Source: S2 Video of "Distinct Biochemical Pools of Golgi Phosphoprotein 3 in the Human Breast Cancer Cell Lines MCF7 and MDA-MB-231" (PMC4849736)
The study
The authors compare biochemical and cellular properties of GOLPH3, a peripheral membrane protein of the Golgi apparatus, in two human breast cancer cell lines (MCF7 and MDA-MB-231) and a non-tumorigenic human breast line (MCF 10A).

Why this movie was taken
It is one of three matching live recordings, one per cell line; this one shows MDA-MB-231 cells. The cells transiently express GOLPH3 tagged with green fluorescent protein (GFP-GOLPH3), shown in greyscale (brighter means more tagged protein); no drug treatment is mentioned. The bright, compact structure is the Golgi apparatus. Imaging was by widefield fluorescence microscopy at 37°C with a 63x oil objective. The right panel is the wider view, with a 10 µm scale bar that applies to it. The two narrow panels on the left appear to be enlarged regions, but the paper does not explain them. The clock reads minutes:seconds, from 00:00 to 02:00, over 238 frames (about 0.5 s apart, calculated from the clock).

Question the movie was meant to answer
How does GFP-GOLPH3 behave over time at the Golgi and in the rest of the cell in this cell line?

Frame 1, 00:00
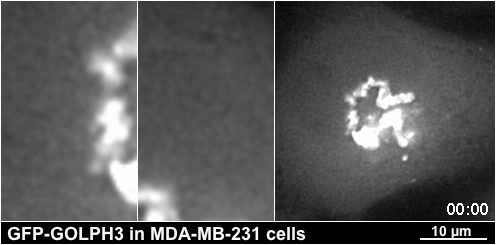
This MDA-MB-231 cell keeps GFP-GOLPH3 in two pools, one concentrated on the Golgi and one dispersed through the cytoplasm. GOLPH3 has no transmembrane anchor. In other work it docks on trans-Golgi membranes by binding the lipid PI4P, and it can exchange with a soluble cytosolic pool. Bound there, it links the membrane through MYO18A to actin, which is proposed to pull out tubules and vesicles, and it helps COPI retain glycosyltransferases in the Golgi.

At this moment the Golgi is an open, lobed ring about 10 µm across, with thick masses joined by thinner, beaded stretches, as expected of a ribbon of linked stacks seen in projection. The even haze filling the cell body is probably mostly soluble GFP-GOLPH3, though out-of-focus light and overexpression may add to it, and no nucleus stands out against it. A bright spot just outside the ribbon and a few fainter ones farther out could be transport carriers, endosomes or detached Golgi fragments.

The recording asks whether GOLPH3-bearing membranes leave the ribbon, as tubules or vesicles, and where they go. The enlargements show ribbon edge and neighbouring cytoplasm, where departing carriers would appear. One frame cannot reveal movement or exchange between the pools.

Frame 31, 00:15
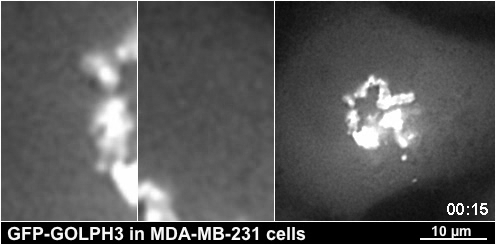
The Golgi ribbon is remodelling at its edges while its overall layout holds, and no GOLPH3-bearing carrier is clearly seen leaving it. Along the enlarged margin, a short knob stands out from the thick lobe at about 7 s, stays attached, and is drawn closer to the lobe by 15 s. Below it, a faint protrusion condenses into a small bead that also remains against the ribbon. Such nubs could be tubules starting to form and then retracting, perhaps under actin or microtubule pull, but cisternae shifting in and out of focus could look similar. The upper ribbon element also draws away from its neighbour, leaving a clearer gap; a thin link may persist unseen.

The bright spot just outside the ribbon and the one near the cell edge barely move. Carriers on microtubules often travel about 1 µm/s, so these are more likely tethered or paused structures. Cytoplasmic GFP-GOLPH3 looks steady, which is compatible with balanced exchange but does not demonstrate it.

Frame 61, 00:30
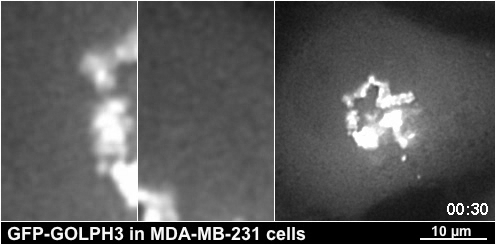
The Golgi appears to release a faint GOLPH3-bearing carrier in this interval, the first departure that can be followed here. At about 24 to 26 s the arched ribbon edge in the second enlargement puts out a dim bulge. By 28 s this signal has stretched outward, and by 30 s it is a separate faint spot 2 to 3 µm beyond the edge, which has flattened behind it. It advances at roughly 0.4 µm/s. A tubule or bud drawn out and cut, probably with a motor pulling along a microtubule, would behave this way, though the cut itself is too dim to resolve.

The thick lobe offers a less certain case. Its knob extends again at about 20 s; by 22 s only a faint patch lies a little farther out, and by 25 s it is gone. Fission, retraction or loss of GOLPH3 as PI4P falls could explain this, and no onward track is seen. The bead lower down stays docked throughout, so not every nub becomes a carrier.

Signal partly fills the gap between the two upper elements by 30 s, suggesting membrane continuity or overlap. The spot near the cell edge dims and reappears about 0.9 µm sideways between 17 and 22 s, then pauses, probably the same structure making a short, motor-driven step. The brighter spot beside the ribbon remains parked.

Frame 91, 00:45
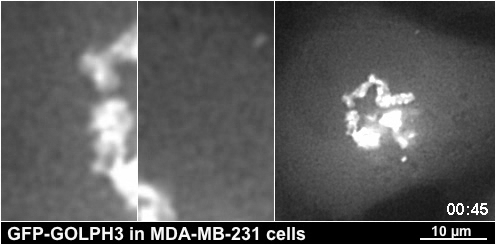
The cell now carries the GOLPH3-bearing membrane that left the arched ribbon edge out toward its margin, the clearest transport event so far. The carrier drifts along as a faint spot at first, becomes a sliver roughly 1 µm long by about 33 s, and travels another 5 to 6 µm by 40 s. It averages about 0.75 µm/s over that run along a gently bending path, faster than during its first seconds off the ribbon, a pace expected of kinesin pulling along a microtubule. It then stops near the periphery and shortens into a spot by 45 s, perhaps as motor pull relaxes, or because it tilts. The signal can be followed back to the ribbon, so a Golgi origin is most likely. Retained GFP shows that some GOLPH3 travels with the membrane; no fusion is visible.

A second mobile spot runs along the cell margin farther from the Golgi. It moves about 2 µm one way between 32 and 37 s, then reverses and covers about the same distance back by 43 s, at about 0.4 to 0.5 µm/s. Such reversals suggest a vesicle or endosome switching between opposing microtubule motors, though its identity is unknown.

The ribbon's edge keeps reshaping: its outer prong smooths into an arch, and the docked bead becomes part of a small open loop. The bright parked spot persists, while the one near the opposite cell edge fades from view, perhaps by leaving focus.

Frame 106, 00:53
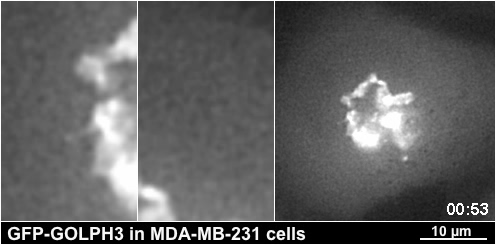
The Golgi ribbon is extending a GOLPH3-bearing tubule into the cytoplasm, the clearest view yet of this step. A short stub grows from the thick lobe at about 46 s, faint signal appears farther out by 48 to 49 s, and by 51 s a thin process roughly 1.5 µm long joins the two. At 53 s it still seems attached, with a small bead at its tip. A motor on a microtubule could be drawing membrane out here, with GOLPH3–MYO18A–actin tension helping, but the movie shows neither. The bead may be a carrier forming; fission has not occurred visibly.

The carrier that stopped near the cell margin barely moves, fades and is lost by 53 s. Fusion with the plasma membrane, GOLPH3 release or loss of focus could explain this, and no spreading flash favours fusion. The ribbon blurs at 53 s, probably from a focal shift, so the small loop's filling-in need not mean its membranes closed.

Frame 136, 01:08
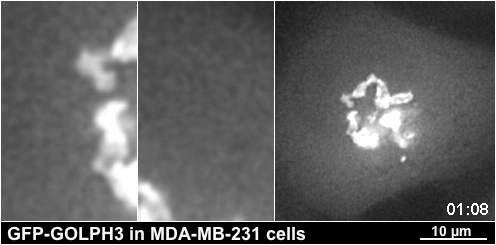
The Golgi did not turn this tubule into a carrier that can be followed. The thin process still reaches into the cytoplasm at 56 s, but its tip bead has dimmed. By 58 s only a faint trace and a stub remain, and by 61 s the process is gone. With no detached spot moving away, retraction into the lobe is the simplest reading. Loss of GOLPH3 as PI4P falls, or fission followed by loss of focus, remains possible. Tubulation alone is therefore not evidence of export here.

The ribbon keeps rearranging more slowly. The small loop is open again at 56 s, confirming that its earlier filling-in was a focal effect. Its gap stays visible, narrowing and widening from second to second, until 67 s and is smaller and paler at 68 s, so its membranes shift or overlap without any clear sign of closing. The upper element gathers into a rounded end, clearly separated from the thick lobe, while its other end remains linked to the rest of the ribbon.

The bright spot outside the ribbon shifts only about 0.3 µm, still consistent with tethering. A dim spot reappears between about 65 and 68 s near the opposite cell edge, close to where one faded earlier. The same structure returning to focus would explain this, although a new arrival cannot be excluded.

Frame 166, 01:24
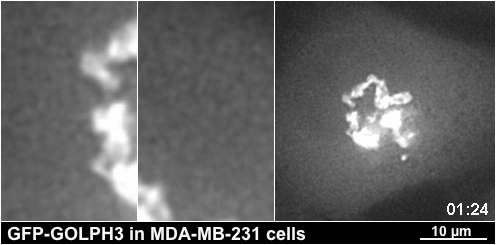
The Golgi ribbon keeps putting out short GOLPH3-bearing protrusions from the same edges, but none clearly becomes a free carrier. The thick lobe pushes its shoulder out again at about 71 s, from the region that formed the earlier knob. This time the bulge persists and is a blunt, broad shoulder by 84 s, so it looks more like a reshaped cisternal rim than a tubule. The arched edge in the second enlargement, near where the carrier left, becomes angular and shows a thin spike well under 1 µm long from about 79 to 82 s, mostly lost by 84 s. Such a brief spike fits a failed pull by a motor or actin, although a tiny vesicle lost from focus cannot be excluded.

The ribbon's links change in opposite ways. The gap between the upper element and the thick lobe is at its clearest, while signal bridging that element to the rest of the ribbon strengthens from about 78 s, perhaps as membrane gathers into the connection or as overlap increases. Below the lobe, the small loop stays open, and its docked bead now forms a small attached prong. The spot outside the ribbon stays parked.

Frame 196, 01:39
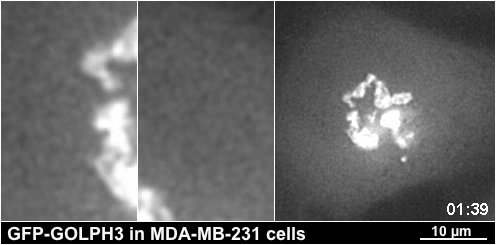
The Golgi ribbon is now rearranging its own connections rather than visibly exporting GOLPH3-bearing carriers. The attached prong below the thick lobe carries a small bead at its tip by 31 s past the minute. It then leans toward the lobe, and by 01:39 faint strands join the two around a paler gap. This looks like a Golgi tubule re-linking neighbouring membranes, which other work has shown can connect ribbon stacks. Overlap in projection could look the same, and fusion cannot be resolved here.

The upper element draws its lower end into a narrow finger, with a clear notch behind it from 01:31, but the finger does not bridge the gap to the lobe. The lobe keeps its blunt shoulder, supporting a reshaped rim over a failed tubule. The arched edge has lost its spike and is smooth again, with no carrier seen leaving. The broad blur at 01:29 is a brief loss of focus, since the same elements return by 01:31. The spot outside the ribbon stays parked, and the cytoplasmic pool looks steady.

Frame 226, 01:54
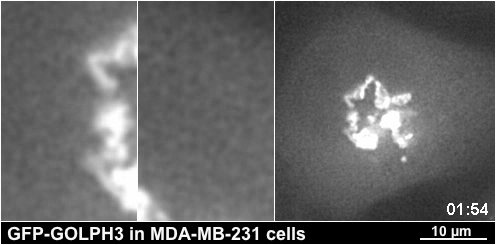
The Golgi ribbon has not kept the possible new link below the thick lobe. The faint strands stay close to the lobe until about 01:44. By 01:49 the prong stands apart again with a bead at its tip, and by 01:52 it points outward into the cytoplasm. This weakens the earlier re-linking idea: the contact was probably transient or just overlap in projection. Outward pull by a motor or actin could straighten the prong, but by 01:54 its tip is faint and diffuse. It may be thinning, losing GOLPH3 or leaving focus, and no detached carrier is seen.

The lobe's blunt shoulder has softened by 01:54, and its connection to the mass below has narrowed and become irregular, as if membrane is being redistributed along the ribbon, though a focal shift probably contributes. The upper element's finger looks thinner and still does not bridge the gap to the lobe. No carrier crosses the cytoplasm beyond the arched edge, and the spot outside the ribbon remains parked.

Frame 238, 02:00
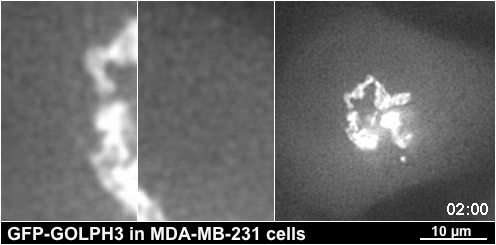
The Golgi ribbon ends the recording still reshaping in place, without visibly releasing a carrier in these last seconds. The prong below the thick lobe is distinct again by 01:55, so the faint tip at 01:54 was probably a focal effect rather than lost GOLPH3. It points outward until about 01:59, and by 02:00 lies closer to the mass beside a paler gap, much like the earlier small loop. That fits a flexible cisternal rim or tubule pulled and released repeatedly, although overlap in projection remains possible. The upper element's finger thickens and hooks at its end within seconds, yet still does not bridge the gap to the lobe. Inside the ring, a small spot gives way to a short streak, perhaps a tubule extending or an element tilting into view.

Over two minutes, GFP-GOLPH3 stayed mainly on a restless but stable ribbon above a cytoplasmic pool, with one carrier followed from the ribbon toward the margin and another mobile spot at the cell edge. Cytoplasmic signal relative to the cell-free background falls by about a quarter and the ribbon dims too, as bleaching with rescaled contrast would produce, so no shift between the pools can be read. The spot outside the ribbon ends almost where it began relative to the ribbon, probably tethered.

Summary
GOLPH3 has no membrane anchor. In other work it docks on trans-Golgi membranes through PI4P and links membrane through MYO18A to actin (PMC4595774), although a later study found its main role in COPI-dependent enzyme retention and saw no export defect without it for the cargo tested (PMC8421267). MDA-MB-231 cells are reported to hold an especially large cytosolic pool (PMC10887169). In this cell, GFP-GOLPH3 marks an open, lobed Golgi ribbon above a dispersed, probably mostly soluble pool. Both persist from 00:00 to 02:00.

The ribbon keeps its overall layout while its edges reshape within seconds. A faint carrier bulges from the arched edge at about 00:24–00:26, is separate by 00:30, and reaches the cell margin at 00:40 after some 8–9 µm. It speeds up from about 0.4 to 0.75 µm/s, which suggests microtubule transport, then pauses and fades by 00:53. A second spot runs about 2 µm along the cell margin and back (00:32–00:43). A knob beside the thick lobe disappears at about 00:20–00:25, perhaps by fission, retraction or loss of focus. A tubule about 1.5 µm long extends from the lobe by 00:51 and is gone by 01:01, most simply by retraction. Later, a blunt shoulder, a brief spike and a flexible prong form without visible fission.

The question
The movie answers partly. GFP-GOLPH3 stays mainly on a restless but stable Golgi ribbon above a cytoplasmic pool (compare 00:00, 01:08 and 02:00). Some of it enters tubules (00:46–00:58) and leaves the ribbon on at least one carrier (00:24–00:45), so it is not confined to the Golgi. Neither the cut nor any fusion is resolved, and the carrier's destination is unknown. Such exits look sparse: in the authors' GFP-Rab6A recording of another cell of this line, many carriers cross the cytoplasm within 30 s. Cytoplasm and ribbon both dim relative to the cell-free background, and the displayed contrast changes over time, so neither pool size nor exchange rate can be read; exchange needs photobleaching or photoactivation. This is one overexpressing cell in a single focal plane, so it cannot establish differences between the cell lines.

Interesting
1. Protrusions recur at two places: the thick lobe (about 00:07, 00:20, 00:46, 01:11) and the arched edge, which released the carrier (00:24–00:30) and later formed a spike nearby (01:19–01:22). RAB6 carriers leave HeLa Golgi at a few fission hotspots (PMC5665954), so these could be similar sites, perhaps rich in PI4P or motor attachments. Confidence is moderate for the recurrence and low for the cause. Image PI4P, RAB6 and microtubules together with GOLPH3, then separately disrupt microtubules and deplete MYO18A.

2. A bright spot just outside the ribbon stays nearly parked throughout and shifts little relative to the ribbon. It could be a tethered carrier, an endosome, a detached Golgi fragment, or a vesicle held at another organelle; GFP-GOLPH3 vesicles have been seen at mitochondrial fission sites in this line (PMC10887169). Confidence is high that it persists and low on its identity. Co-label TGN46, a cis-Golgi marker, endosomal Rabs and mitochondria; photobleach it to see whether GOLPH3 returns, and from which pool.

3. The upper element behaves differently at its two ends. Its bridge to the rest of the ribbon strengthens from about 01:18, while its gap to the thick lobe is never bridged and is clearest at about 01:10–01:22. The prong below the lobe contacts the ribbon only transiently. In other work ribbons balance formation and cleavage of connecting tubules (PMC9263219), but overlap or focus could mimic this here. Confidence is low. Combine fast 3D super-resolution with photobleaching of a Golgi transmembrane enzyme to test continuity.

